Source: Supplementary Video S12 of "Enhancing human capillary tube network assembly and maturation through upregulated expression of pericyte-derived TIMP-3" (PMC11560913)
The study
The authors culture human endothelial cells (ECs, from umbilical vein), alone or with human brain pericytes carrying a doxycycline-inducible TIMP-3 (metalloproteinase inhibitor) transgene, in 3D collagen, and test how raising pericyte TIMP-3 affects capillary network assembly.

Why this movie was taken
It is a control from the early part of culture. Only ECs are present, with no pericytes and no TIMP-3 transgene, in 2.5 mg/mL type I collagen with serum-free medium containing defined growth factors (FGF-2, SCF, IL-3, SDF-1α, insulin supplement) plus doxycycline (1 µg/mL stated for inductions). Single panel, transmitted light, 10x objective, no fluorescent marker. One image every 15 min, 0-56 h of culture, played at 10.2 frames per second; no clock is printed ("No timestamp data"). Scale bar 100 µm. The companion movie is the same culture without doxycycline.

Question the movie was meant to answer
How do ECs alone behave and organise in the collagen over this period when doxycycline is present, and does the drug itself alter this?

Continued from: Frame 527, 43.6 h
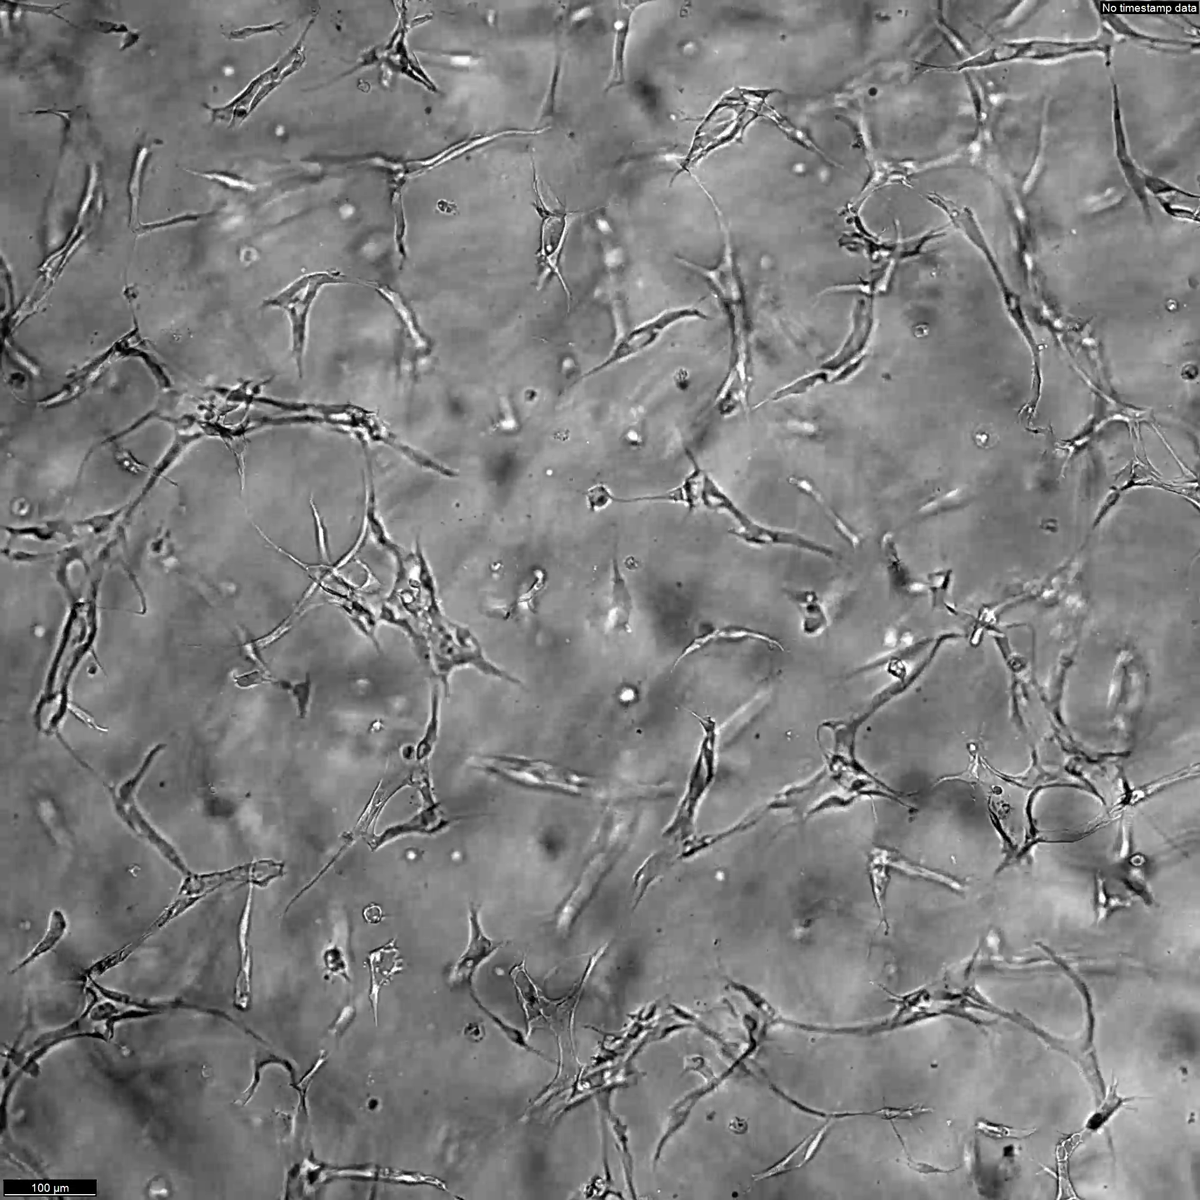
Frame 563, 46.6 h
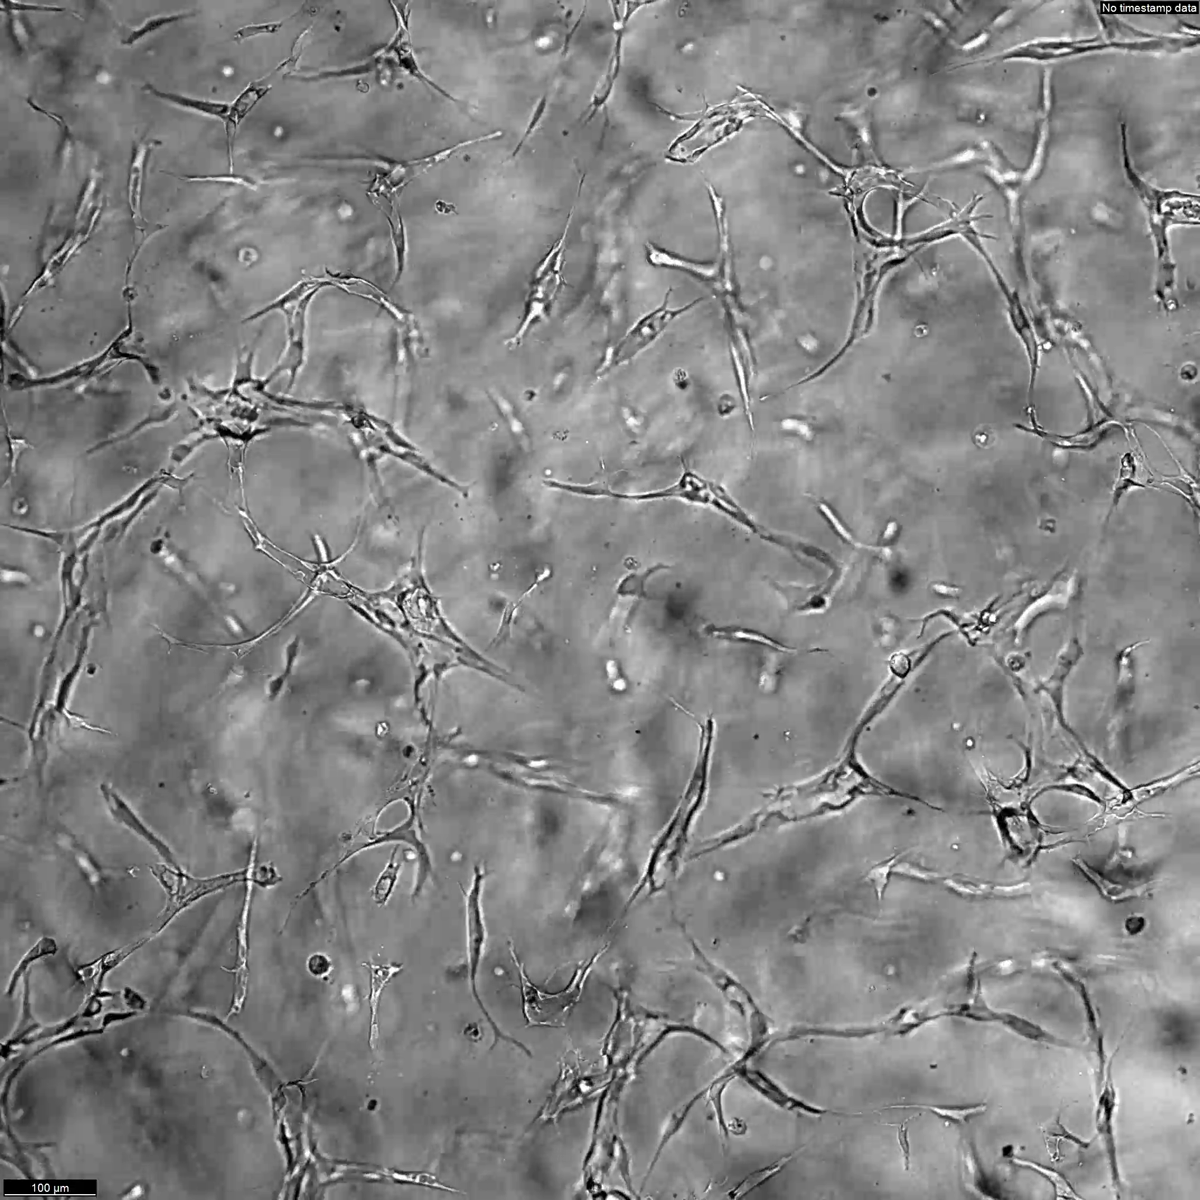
The ECs are transferring attachments from one partner to another, so local meshes gain stability without forming one continuous network. The upper-right arch dropped its threadlike tie to the spindle below, while its right limb reached the neighbouring ring. The released spindle survives as a cross-shaped cell.

On the left, the loop reversed its walls: the former threadlike side thickened, whereas the opposite wall faded to a trace or left focus. Above it, an arched cell sent a leg down to the main chain. Toward the lower right, the lumpy forked group smoothed into a three-armed branch point by about 45 h, probably as junctions and contractile tension aligned its cells. The long lower chain's right end apparently let go of the upright arm, while its left group extended toward the spindle above.

Beside the persistent oval gap at right, cells now enclose a dark-rimmed space, but earlier lookalikes collapsed, so a lumen remains unproven. Doxycycline still permits this exchange.

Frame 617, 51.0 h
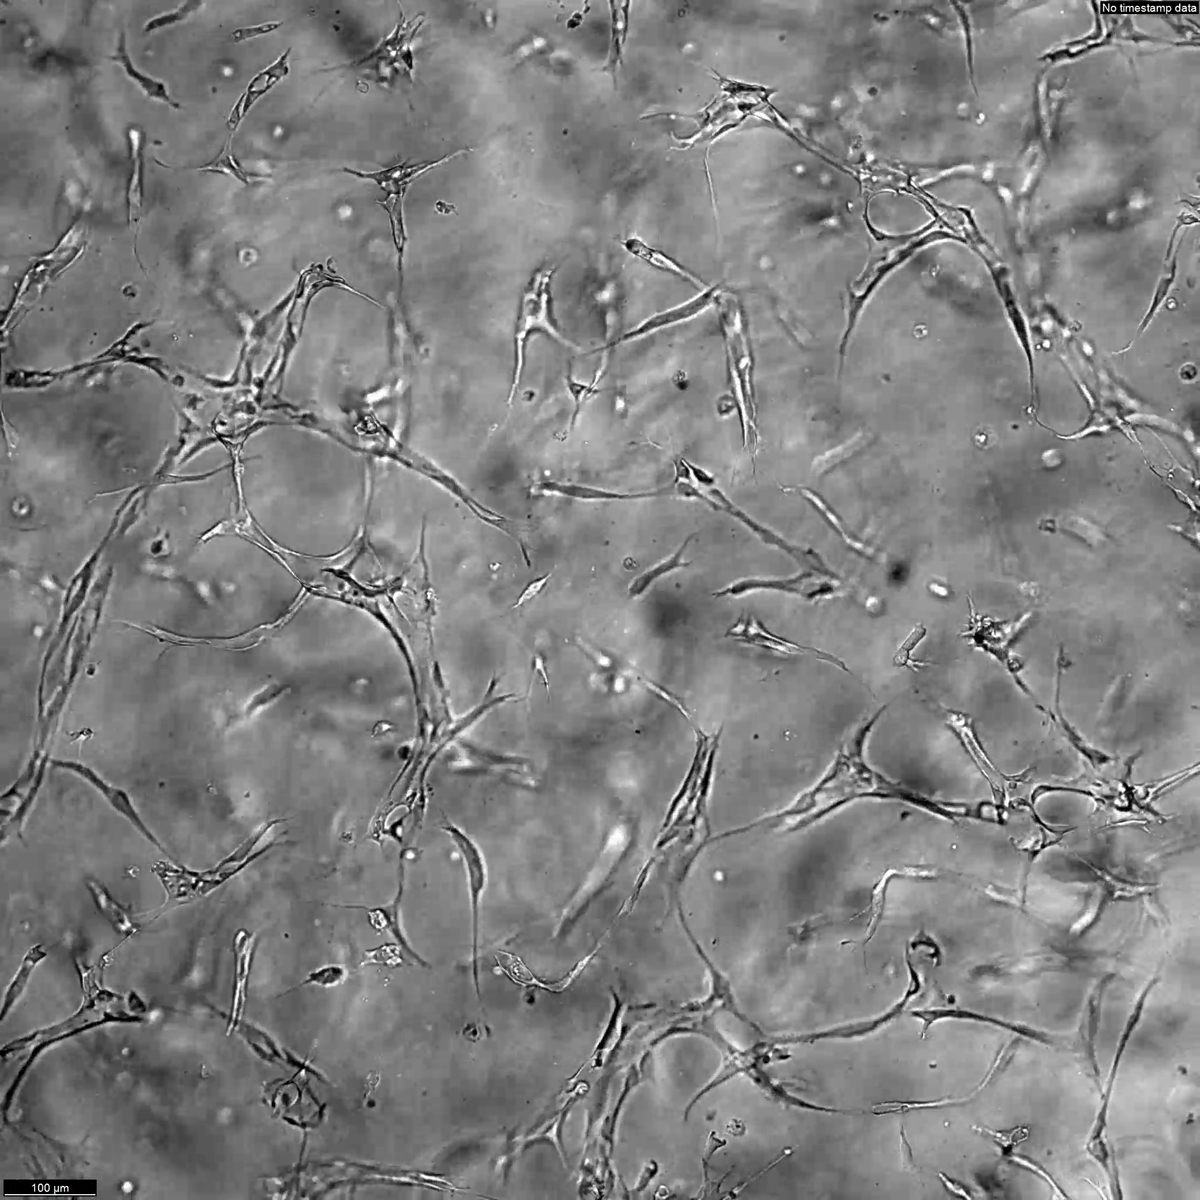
The ECs are still trading attachments, and the clearest exchange is at the three-armed branch point toward the lower right. Its thin right process reached the ring group by about 48.8 h and thickened into a cord, while its upper arm let go and shortened, leaving a small cell stranded beyond the tip. Probably, the new anchorage drew cell bodies and contractile tension toward the ring. The ring's dark-rimmed space meanwhile shrank away, like its earlier lookalikes, while the oval gap persists, so a durable lumen is still unproven.

Longer links also form: the lower chain's right end rejoined the upright arm by about 48 h, the chain and the spindle above it joined through a slender strand by about 49.5 h, and the long left cord sent an elongated cell down to the lower-left group. In exchange, the arched cord at the bottom left broke up, with one cell curling into a ring. The left loop's faded wall is clear again, so it had probably thinned or left focus rather than been lost. Doxycycline still permits both joining and loss.

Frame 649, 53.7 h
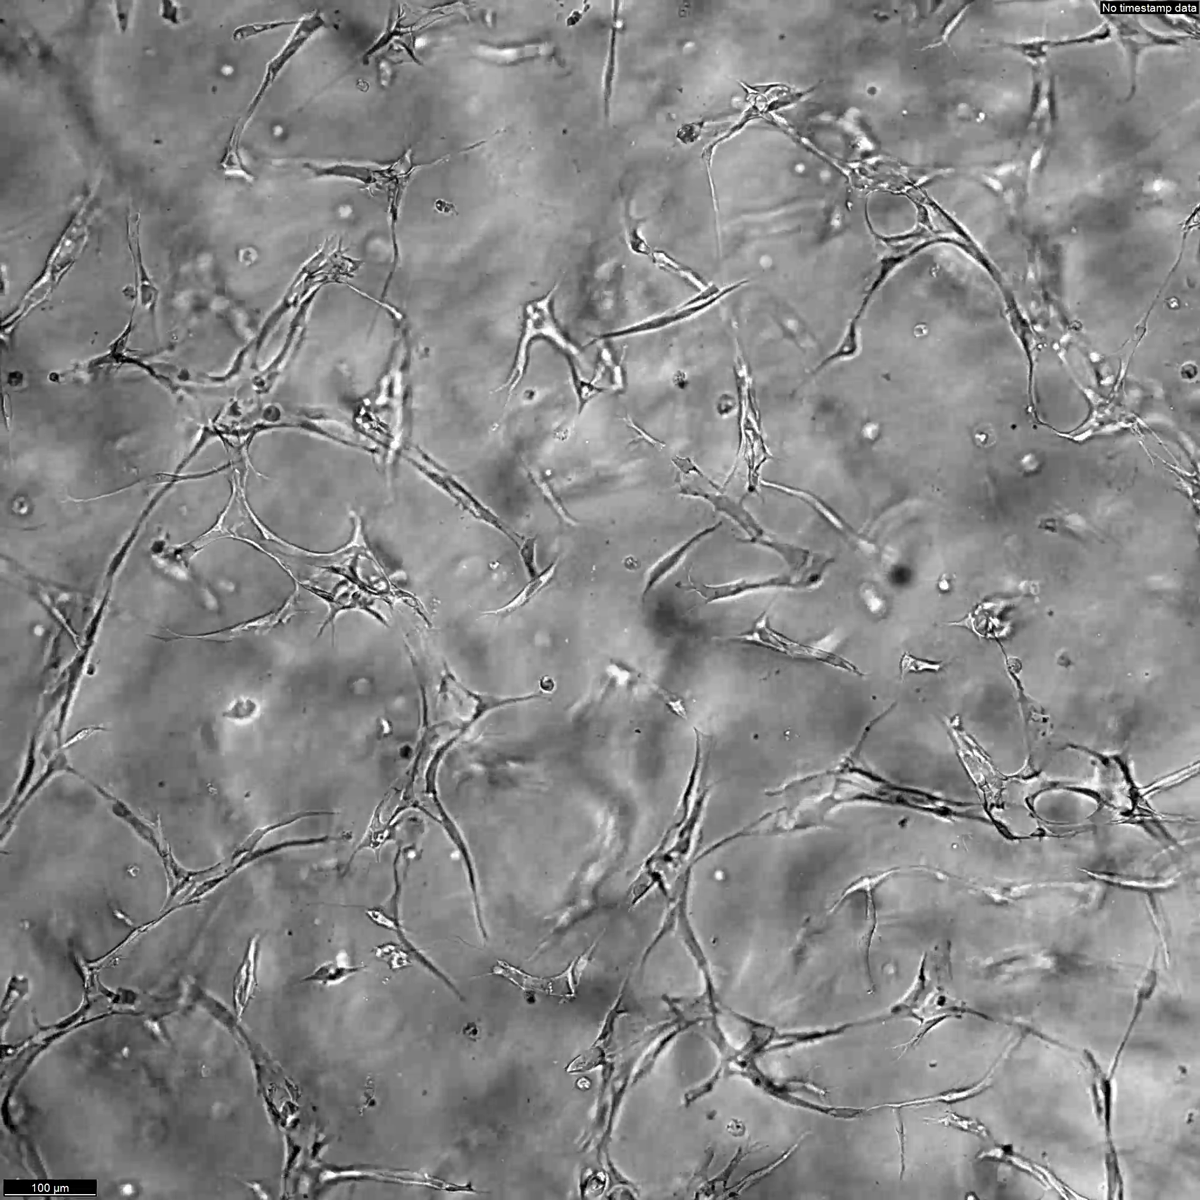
The ECs are rebuilding links they had dropped, and cells moving along thin processes turn some of them into thicker cords. The clearest case is the slender strand between the lower chain and the spindle above, which filled out into a robust cord by about 52.7 h. The free spindle below the left-central cord joined its lower end by about 52.4 h, extending it downward. At the bottom left, the ring-shaped cell uncurled and the broken arch is again largely continuous, while a thread from the group above became a clear connection. Toward the lower right, the hooked process collapsed into a compact cell body by about 51.9 h, and the chain carrying it keeps only a thinning link to the upright arm.

At the three-armed branch point, cell material spread onto the left process as the upper arm thinned to a thread, probably because contraction favours the anchored sides. By contrast, the cord above the ring let go by 51.9 h and dwindled to a ragged thread with small rounded pieces, perhaps a failing cell. The left loop's right wall has also parted. The ring's oval gap persists, still without proof of a lumen. Doxycycline permits this late repair.

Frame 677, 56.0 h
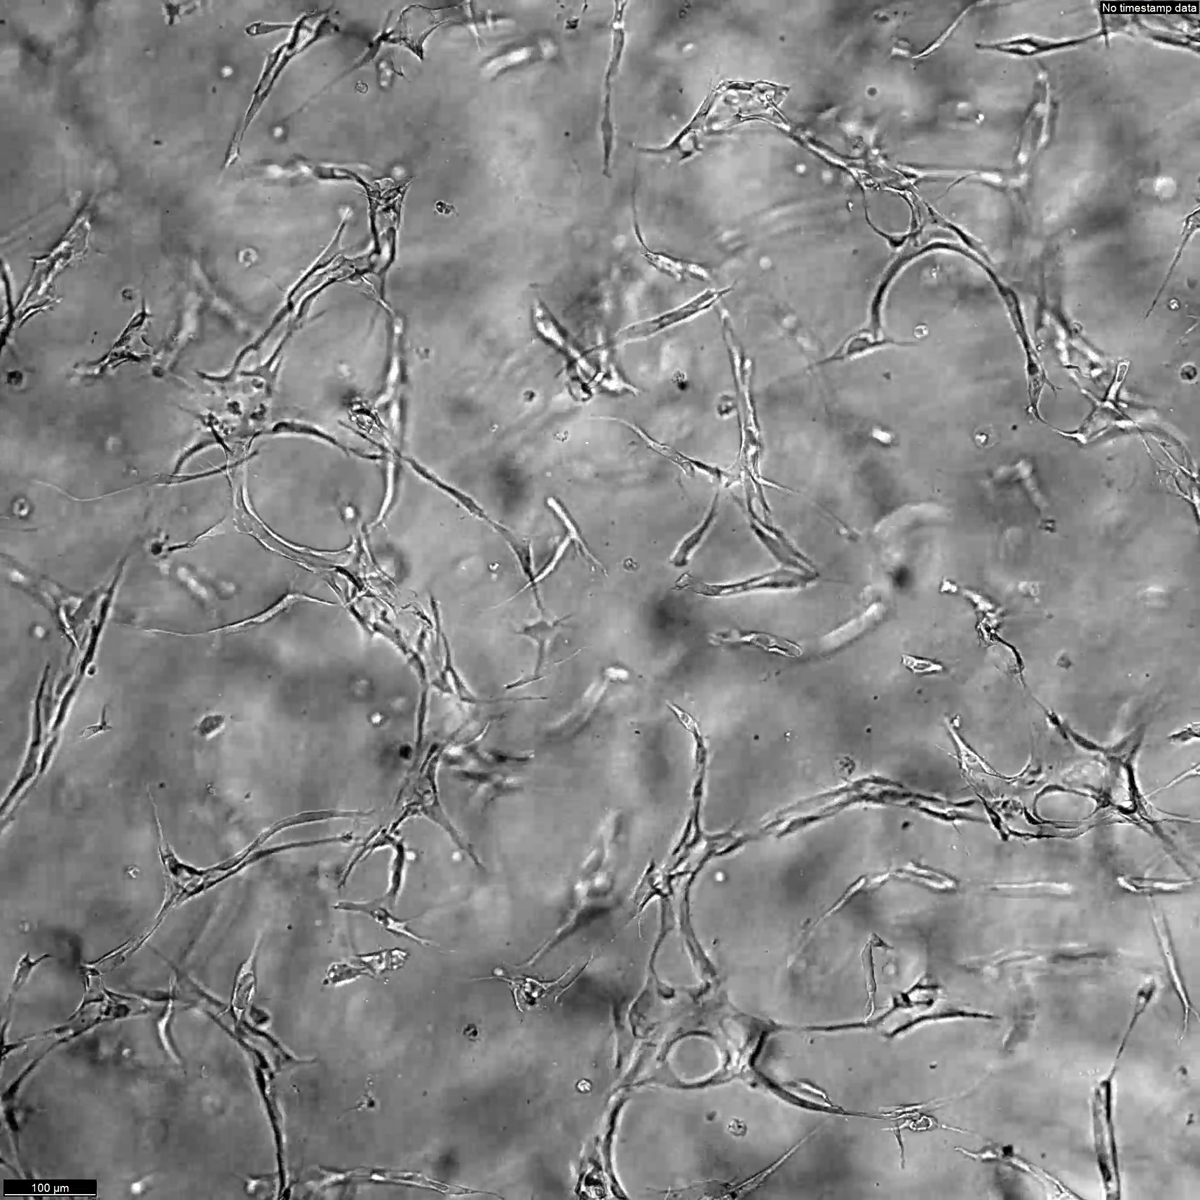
The ECs finish this period still exchanging contacts, with some thin links becoming robust multicellular cords. Toward the lower right, cells filled the left process of the three-armed branch point, making a smooth cord from the ring to the upright spindle by about 55.6 h, while the upper arm withdrew. Probably, cell migration and actomyosin tension followed these anchored ends. On the left, the loop's right wall reached the floor again, re-closing a mesh about 150 µm across.

Other links failed: the long left cord let go of its upper hub, and the lower chain lost the upright arm. The ragged cells above the ring instead stretched and reconnected through a thin process, so my suggestion of a failing cell now looks wrong.

Cells at the lower hub tightened around a round space about 60 µm wide, but it began as a gap between cords, so it probably surrounds gel. By 56 h, ECs in doxycycline form branched local networks without proven lumens; any drug slowing needs the untreated comparison.

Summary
Human endothelial cells (ECs) build branched cords in collagen by extending processes, joining neighbours and keeping some contacts while dropping others. At 0 h they are mostly single, rounded and spiky. By 2.5 h many have long, tapering processes, and by 3.5 h some have already been withdrawn. By 10.8 h many cells belong to multicellular cords, and by 14.9 h a mesh about 100 µm across has closed on the left. From 20 to 38 h cords lengthen, meshes close and reopen, and free cells join standing cords. From 41 to 56 h groups fuse into chains of several hundred micrometres, and cells fill some thin processes to make thicker cords, although links still break. Over the movie the count of separate in-focus cells and groups falls from about 235 to 90 while the in-focus area they cover stays near a quarter of the field, as expected if cells join; some may also leave focus. At 56 h the ECs form branched local networks around gel spaces, with few rounded cells in focus and no proven lumens. Integrin adhesion, Rac- and Cdc42-driven signalling and MT1-MMP proteolysis, known from other EC cultures (PMC9441561), and probably actomyosin tension, drive this, but none was measured here.

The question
The movie partly answers the question. It shows clearly how ECs alone behave in doxycycline: they sprout within hours (0-2.5 h), form cords by 10.8 h, close meshes (14.9, 18.6, 31.3 h) and keep remodelling branched networks to 56 h. The drug therefore does not block motility, cord formation or fusion. In the EC-only companion, presumably without doxycycline, assembly runs at nearly the same pace: separate in-focus groups number 227, 179, 132, 101 and 91 at 0, 10.8, 20.4, 43.6 and 55.5 h, against 235, 177, 143, 110 and 88 here. So no gross slowing is seen, but one field each, with somewhat different density, cannot exclude a modest effect. Elsewhere doxycycline at 1.6-3.1 µg/mL, above the dose stated for this study, reduced tube formation by bovine ECs on Matrigel (PMC11994896). Replicates scored for cord length, branch number and timing are needed. Lumen formation is also unresolved, because transmitted light cannot separate a sealed lumen from enclosed gel. Both conditions are inferred from file numbers.

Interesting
1. Links are often lost and remade, as between the forked group and the spindle on its left, toward the lower right (lost by 39 h, regained by about 41 h). Remodelling does not settle: similarity between successive images keeps falling, from about 0.82 to 0.7, here and in the companion. Elsewhere, EC tubes without pericytes widen, shorten and lay down no basement membrane (PMC9441561), so ECs alone may lack a stabilising influence. The turnover is clear, but the cause is a guess. Track link lifetimes with labelled VE-cadherin, with and without pericytes.

2. Some thin processes become thick cords as cell material moves along them, as in the slender strand above the lower chain (49.5-52.7 h) and the left process of the branch point beside it (53.7-56 h). They may serve as tracks: in other cultures MT1-MMP cuts tunnels in which ECs can then move without it (PMC9441561). I am moderately sure of the thickening, less of the mechanism. Label single cells, image collagen by reflectance, and inhibit MT1-MMP early or late.

3. Gel gaps can become smooth and round, such as the 60 µm space in the lower hub at 56 h, while dark-rimmed ovals (38.6 h) collapse by 43.6 h. Contractile cords may round the gaps; the ovals might be failed lumens, though cells curled around gel seem likelier. My confidence is low. Use confocal imaging with fluorescent dextran and labelled collagen, plus laser cutting or myosin inhibition.

